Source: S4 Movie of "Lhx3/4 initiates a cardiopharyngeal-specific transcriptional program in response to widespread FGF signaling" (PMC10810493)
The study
The authors work with embryos of the tunicate Ciona robusta, an invertebrate chordate, and ask how different cell lineages respond differently to the same FGF signal. In one set of experiments they express the transcription factor Lhx3/4 in the anterior neural plate lineage and compare these embryos with controls.

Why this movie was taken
It is a control, a live embryo electroporated with Dmrt>GFP and without the added Lhx3/4. GFP (shown in greyscale) is driven by the Dmrt enhancer and labels anterior neural plate lineage cells; there is no second marker. Built from confocal Z-stacks (20x objective) taken every 20 min, from about Stage 15-16 (about 7 h after fertilization) through Stage 25 (early larva); 15 frames, one panel. No clock or scale bar is visible in the first and last frames. The caption says dorsal side up and anterior to the left, but the embryo's orientation in these frames may differ. Part of a second, dim embryo is at lower right.

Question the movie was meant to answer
How do the labelled cells, and the shape of the tissue they form, change over this period in a control embryo?

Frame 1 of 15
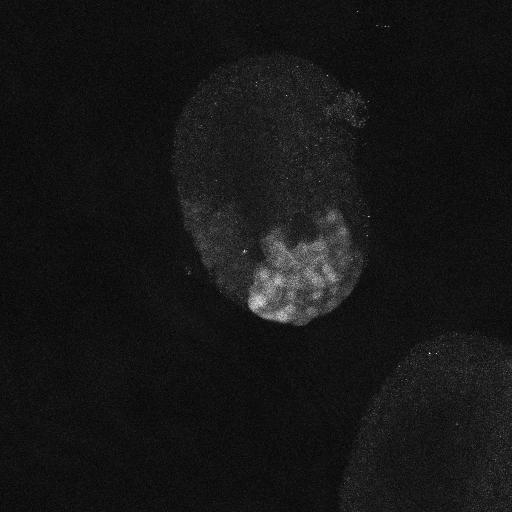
The embryo is a *Ciona* neurula, in which a sheet of ectoderm is being turned into brain and head structures. The anterior neural plate descends from a few FGF-induced ectodermal founder cells that switch on Dmrt. In earlier work, its more posterior cells contribute to the anterior sensory vesicle (brain) and its front cells to the adhesive palps, with oral siphon precursors in between. FGF/ERK signalling is reused to separate these fates, so the response depends on which transcription factors a cell already holds. The study tests this by adding Lhx3/4; this embryo shows the lineage without it.

The lineage is already specified but not yet shaped into organs: Dmrt>GFP cells form one coherent, broad patch at one end of a still ovoid, tailless embryo, which identifies that end as anterior. The patch is mottled, probably because cells differ in plasmid inheritance and GFP accumulation as well as in depth. Its trailing margin extends two arms around an unlabelled gap, perhaps where the plate borders other neural lineages or is folding; a single marker cannot decide. The neighbouring embryo shows almost no reporter, most simply poor plasmid uptake. GFP perdures, so it will trace descendants rather than report current Dmrt activity.

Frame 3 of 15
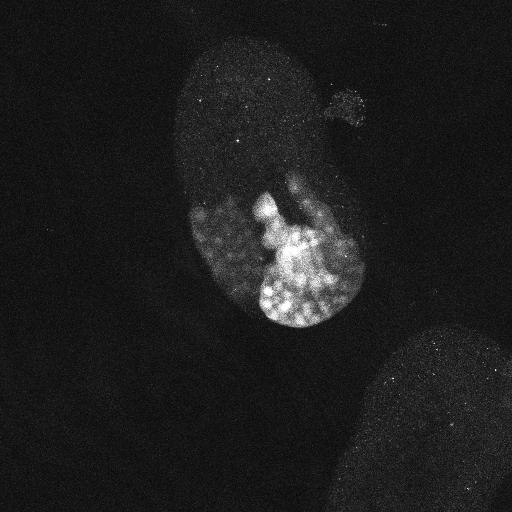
The anterior neural plate is being reshaped from a broad sheet into a compact, thicker rudiment while the embryo enters tailbud elongation. Over about 40 minutes, the Dmrt>GFP cells first reached rearward as two lengthening arms. They then gathered into a dense, bright core behind a rounded anterior cap, and the unlabelled gap between the arms narrowed to a slit. This supports the folding option raised earlier: the arms are probably the lateral edges of the plate drawing together. In other *Ciona* work, actomyosin contraction along the neural-epidermal boundary zips the tube shut from back to front, but neither contractility nor final closure is visible here.

A notch now sets the core and arms off from the cap, perhaps the first physical sign of prospective brain separating from palp and oral siphon territory. The brighter signal reflects continuing GFP accumulation, though stacked cells in the folded core would add to it. The unlabelled posterior body has narrowed and begun to curve.

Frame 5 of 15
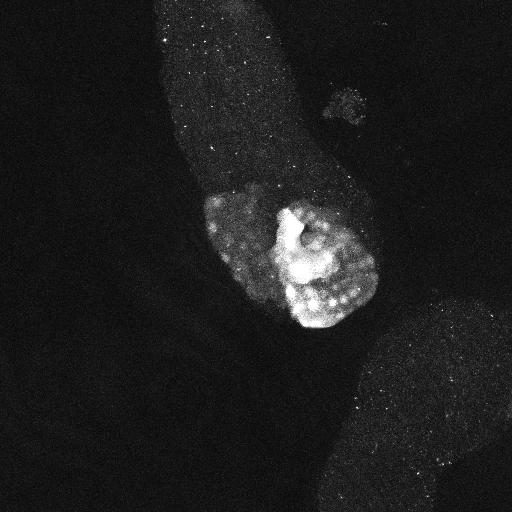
The anterior neural tube appears to be closing from back to front. The arms of Dmrt>GFP cells kept a sharp-edged wedge between them for about 20 minutes; in the next 20 their rear tips met, leaving a small hole against the bright core. This strengthens the zippering interpretation, and the hole may be the remaining neuropore, though unlabelled cells or a lumen could look similar in projection. The brighter arm against its dimmer, beaded partner probably reflects mosaic plasmid inheritance or differing depth.

The core brightened, and a dimmer furrow now marks it off from the cap, whose cells lie partly in transverse rows. The furrow still contains labelled cells, so it is a boundary forming within one tissue and not yet a separation. This fits the proposed parting of brain from palp and oral siphon territories. A weakly labelled neighbouring territory is probably trunk epidermis with low reporter activity, and it ends sharply near the tail base. The unlabelled tail has extended out of view, in *Ciona* a process driven largely by notochord intercalation and elongation.

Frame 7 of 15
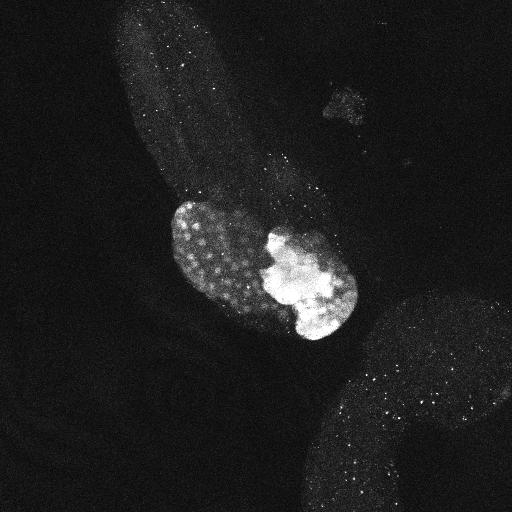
The labelled brain rudiment appears to be closing and consolidating as it becomes distinct from the tissue in front. The small hole was gone within 20 minutes, and the Dmrt>GFP core is now a compact, lobed mass whose rear arm has shortened to a stub. That fits neuropore closure, although the embryo seems to have rolled slightly, which could also hide an opening. Dimmer, beaded cells persist along one flank of the core, so the "partner arm" I described may instead be weakly labelled surface ectoderm.

A notch deepens between core and cap, while the cap narrows to a rounded front end, probably containing palp and oral siphon precursors.

The faint trunk territory now resolves into separate spots, brightest at its rear corner beside the tail base. They could be nuclei of an epidermal sheet, as I supposed, or separate mesenchyme cells inside the trunk, a tissue where *Ciona* reporter plasmids are known to leak (PMC9511217). The spots alone cannot decide. If they are epidermis, the sharp limit at the tail base could reflect a lineage boundary; if mesenchyme, it would mark where trunk mesenchyme ends, and the weak signal would say little about Dmrt regulation.

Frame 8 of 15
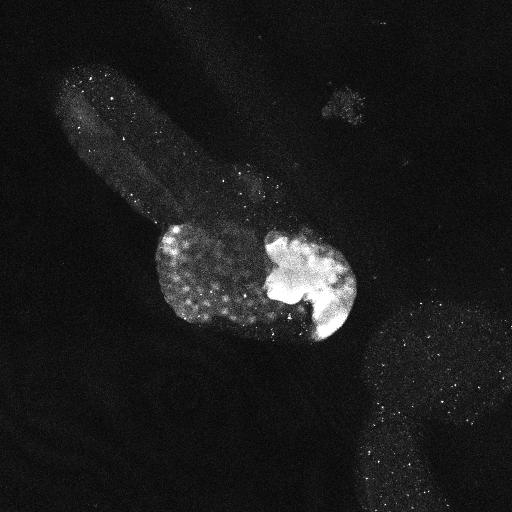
The brain rudiment and the tissue in front of it continue to take on separate shapes while staying one connected Dmrt>GFP territory. The core ends rearward in two blunt lobes, and its former arm, now one of these lobes, carries a dim cell at its tip. The cap has become a tapering crescent around the front of the trunk. The notch cuts in from only one side while labelled cells stay continuous on the other. If the tail bends ventrally, as is usual in *Ciona*, the crescent reaches toward the ventral side, where a palp would form.

Trunk and tail swung together, so some of this reshaping, and the brighter beaded flank, could come from rolling. The sharp rear edge of the core probably abuts A-line neural tissue, which in *Ciona* lineage work forms the more posterior brain (PMC8450388). The tail now ends bluntly within view and measures about one trunk length, less than was visible 20 minutes earlier. A growing tail should not shorten, so it is probably turning out of the imaged depth, and the blunt end may be that bend and not the true tip. The part that can be seen remains essentially unlabelled, so strong reporter activity stays anterior.

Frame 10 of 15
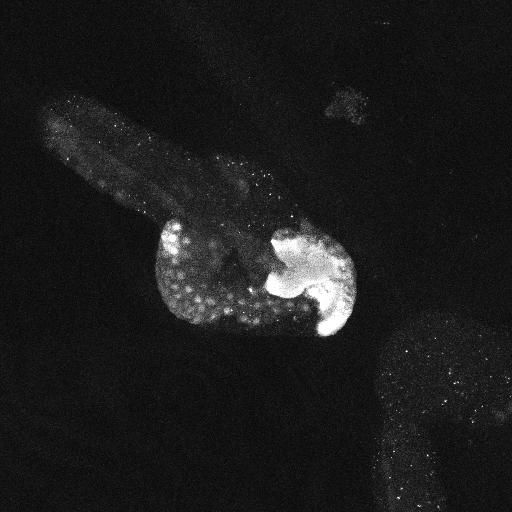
Brain and front ectoderm are still joined but are becoming smoother, more distinct tissues. Over these 40 minutes the Dmrt>GFP core lost its lumpy outline, and its two rear lobes now flank a deeper, cleaner V beside unlabelled tissue, probably the A-line brain. This suggests the rudiment's cells are packing into an epithelium, with the lobes perhaps its two sides or flanks of the sensory vesicle, though one projection cannot show a lumen. The core's position within the trunk barely changed, so rolling explains less here than before.

The front crescent narrowed and its free end brightened. Fine transverse striations now cross its outer part, perhaps cells elongating perpendicular to the surface, as palp precursors are known to do in *Ciona*.

The trunk spots are better resolved and probably mark nuclei, where untagged GFP often concentrates. A few at the trunk's rear corner beside the tail bend brightened steadily; mosaic reporter expression or crowding there could explain this, and the marker alone gives no identity.

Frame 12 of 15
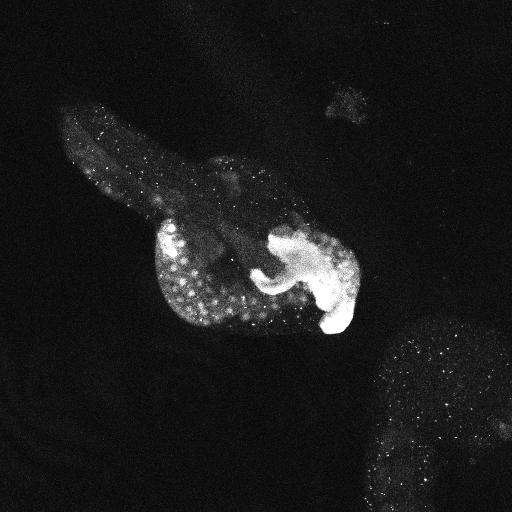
The brain rudiment is changing from a lobed mass into a thinner, curved tissue. Over 40 minutes its lower rear lobe tapered to a point, then lengthened into a slender arm hooked around unlabelled tissue, while the upper lobe changed little. This uneven change is hard to explain by rolling alone. The arm could be one wall of the sensory vesicle thinning by cell rearrangement or lumen growth, but no lumen is resolved. A faint band runs from the V toward the tail, consistent with A-line brain and neural tube behind it.

The front territory thickened and now ends in a blunt, very bright tip set off by a slight constriction, a plausible palp-forming region, though distinct palps are not visible. Along the outer front, the striations gave way to nucleus-sized spots, so I probably misread weakly labelled covering ectoderm as elongating palp precursors.

The trunk and the visible part of the tail kept almost the same length and position throughout, which supports real reshaping of the brain tissue over a turn of the whole embryo.

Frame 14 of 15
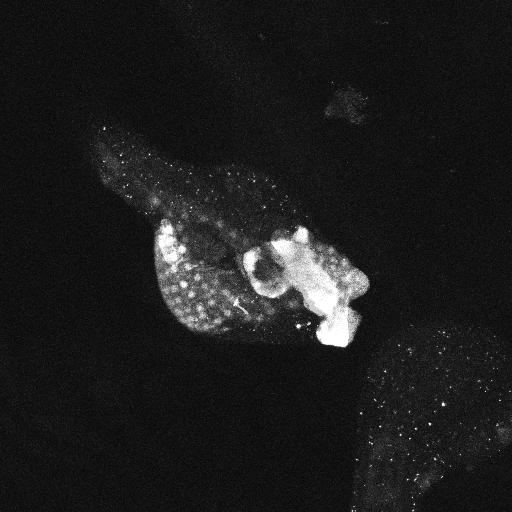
The brain rudiment is taking on the form of a sensory vesicle. Within 20 minutes the slender Dmrt>GFP arm curled up into a hook, and by 40 minutes it nearly met the upper lobe, enclosing a rounded dark space. Progressive curling fits a vesicle wall bending around an expanding lumen, so the tissue in the V that I called A-line brain may be partly cavity. Unlabelled brain cells inside the ring remain possible.

The front end is also subdividing. The weakly labelled outer ectoderm first formed a point, then a rounded knob, separated by a new notch from the very bright tip, which has broadened. These are probably emerging palps with unequal reporter levels, so I may have been too quick to exclude palp precursors from that outer region.

A small bright bulge rises from the upper lobe toward the presumed dorsal surface; it could be oral siphon primordium, but position alone cannot identify it. The bright rear trunk cluster persists, and among the trunk spots one labelled cell now carries a thin process, as a migrating mesenchyme cell or a neuron might; debris is not excluded. The visible tail lost about a quarter of its length, most likely by bending further out of plane.

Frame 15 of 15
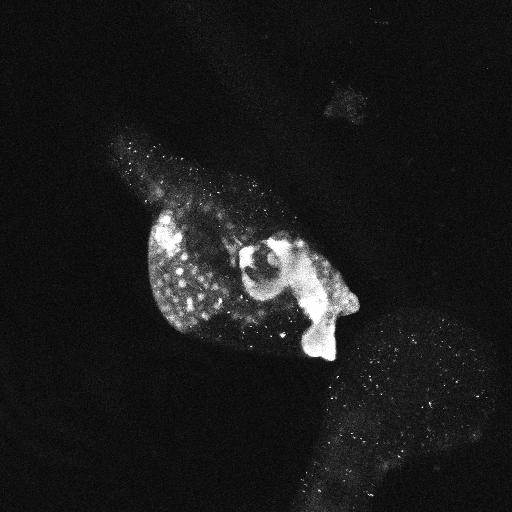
The sensory vesicle keeps its curved form as the front ectoderm continues to divide into separate projections. The Dmrt>GFP brain tissue still surrounds a rounded dark space, but its rear wall now shows a dark break between the bright end cell and the lower arm. The near-complete ring may therefore partly reflect cells overlapping in projection. A dim, rounded profile now lies within the space beside the front wall. It could be a cell bulging into the lumen, as pigment cells do in *Ciona*, but no pigment or identity marker is visible.

The weakly labelled knob has become conical, and a wider gap separates it from the bright tip, which is now a lobe on a narrowed neck. This strengthens the interpretation of emerging palps. The dorsal bulge no longer projects, so my oral siphon suggestion has little support; tilting could explain its loss.

Overall, this control lineage changed from a broad plate into a curved brain territory that remains connected to sculpted front ectoderm.

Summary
The anterior neural plate descends from FGF-induced Dmrt-expressing founder cells. In earlier work it forms anterior brain, oral siphon precursors and palps (PMC8450388, PMC6820760). GFP perdures, so the reporter marks descendants, not current Dmrt activity.

At the start (about 7 h after fertilization), the labelled cells formed one broad patch with two rear arms. By 40 minutes they had gathered into a dense core behind a rounded cap. The arm tips met by 80 minutes and the remaining hole disappeared by 100, consistent with back-to-front neural tube closure, although embryo rolling contributes uncertainty. Meanwhile, the largely unlabelled tail extended; it later looked shorter, probably because it bent out of the imaged depth.

From 140 to 180 minutes, core and cap became distinct but stayed joined. By 220 minutes the core's lower lobe had become a slender arm, which curled around a rounded dark space by 260, probably the sensory vesicle lumen. Also by 260 minutes the front tissue had split into a bright lobe and a dimmer knob, which was conical by 280 (about 11.7 h by the stated interval). These are probably emerging palps.

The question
The movie answers partly: tissue shape is clear, but cell fate and individual cell behaviour are not. In this control, the labelled cells changed from a broad plate (frame 1) through a folded, closing rudiment (frames 3–7) to a lobed core continuous with a front crescent (frames 8–10). The core then became a curved, nearly ring-shaped brain territory, and the front became separate projections (frames 12–15). Thus the lineage remained connected while its parts took different shapes. A second control embryo from the study also formed a labelled, dark-centred brain territory joined to a bright front crescent, which supports the vesicle reading.

Palp, oral siphon and brain identities rest on position and known lineage. Lumen, closure and cell rearrangements are inferred from projections. Control embryos alone cannot show what added Lhx3/4 changes.

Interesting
1. A cluster of spots at the rear trunk corner brightened steadily from about frame 3 to frame 11, nearing display saturation, while the rest of the labelled trunk changed little. I called the spots epidermis, but mesenchyme is a documented site of leaky *Ciona* reporter expression (PMC9511217, PMC10962819) and fits as well. The second control has a similar brightening row beside the tail base, so this is not unique to one embryo, and a cell with a thin process in frame 14 also suits mesenchyme or a neuron. Confidence in the brightening is high, in identity low. Epidermal and mesenchymal markers, optical sections and endogenous Dmrt in situ would decide.

2. The core's lower lobe thinned and curled while the upper changed little (frames 10–14). From frame 10 to 12 the trunk and visible tail kept their length, so rolling is a poor explanation for the first part. Vesicle walls may shape themselves unequally, perhaps through local rearrangement or lumen pressure. Confidence is moderate, because tilt and unlabelled cells could mislead. Membrane and lumen markers in 3D, with local actomyosin inhibition, would test this.

3. Two front projections emerged with very different GFP levels (frames 14–15), where *Ciona* larvae have three palps (PMC7578030). Mosaic plasmid inheritance is the simplest explanation; different lineage origin or enhancer history is possible, and a third palp may be hidden or not yet formed. Confidence in the difference is high, in its cause low. Comparing many embryos, with a ubiquitous co-electroporated reporter and palp markers such as Islet, would separate these.

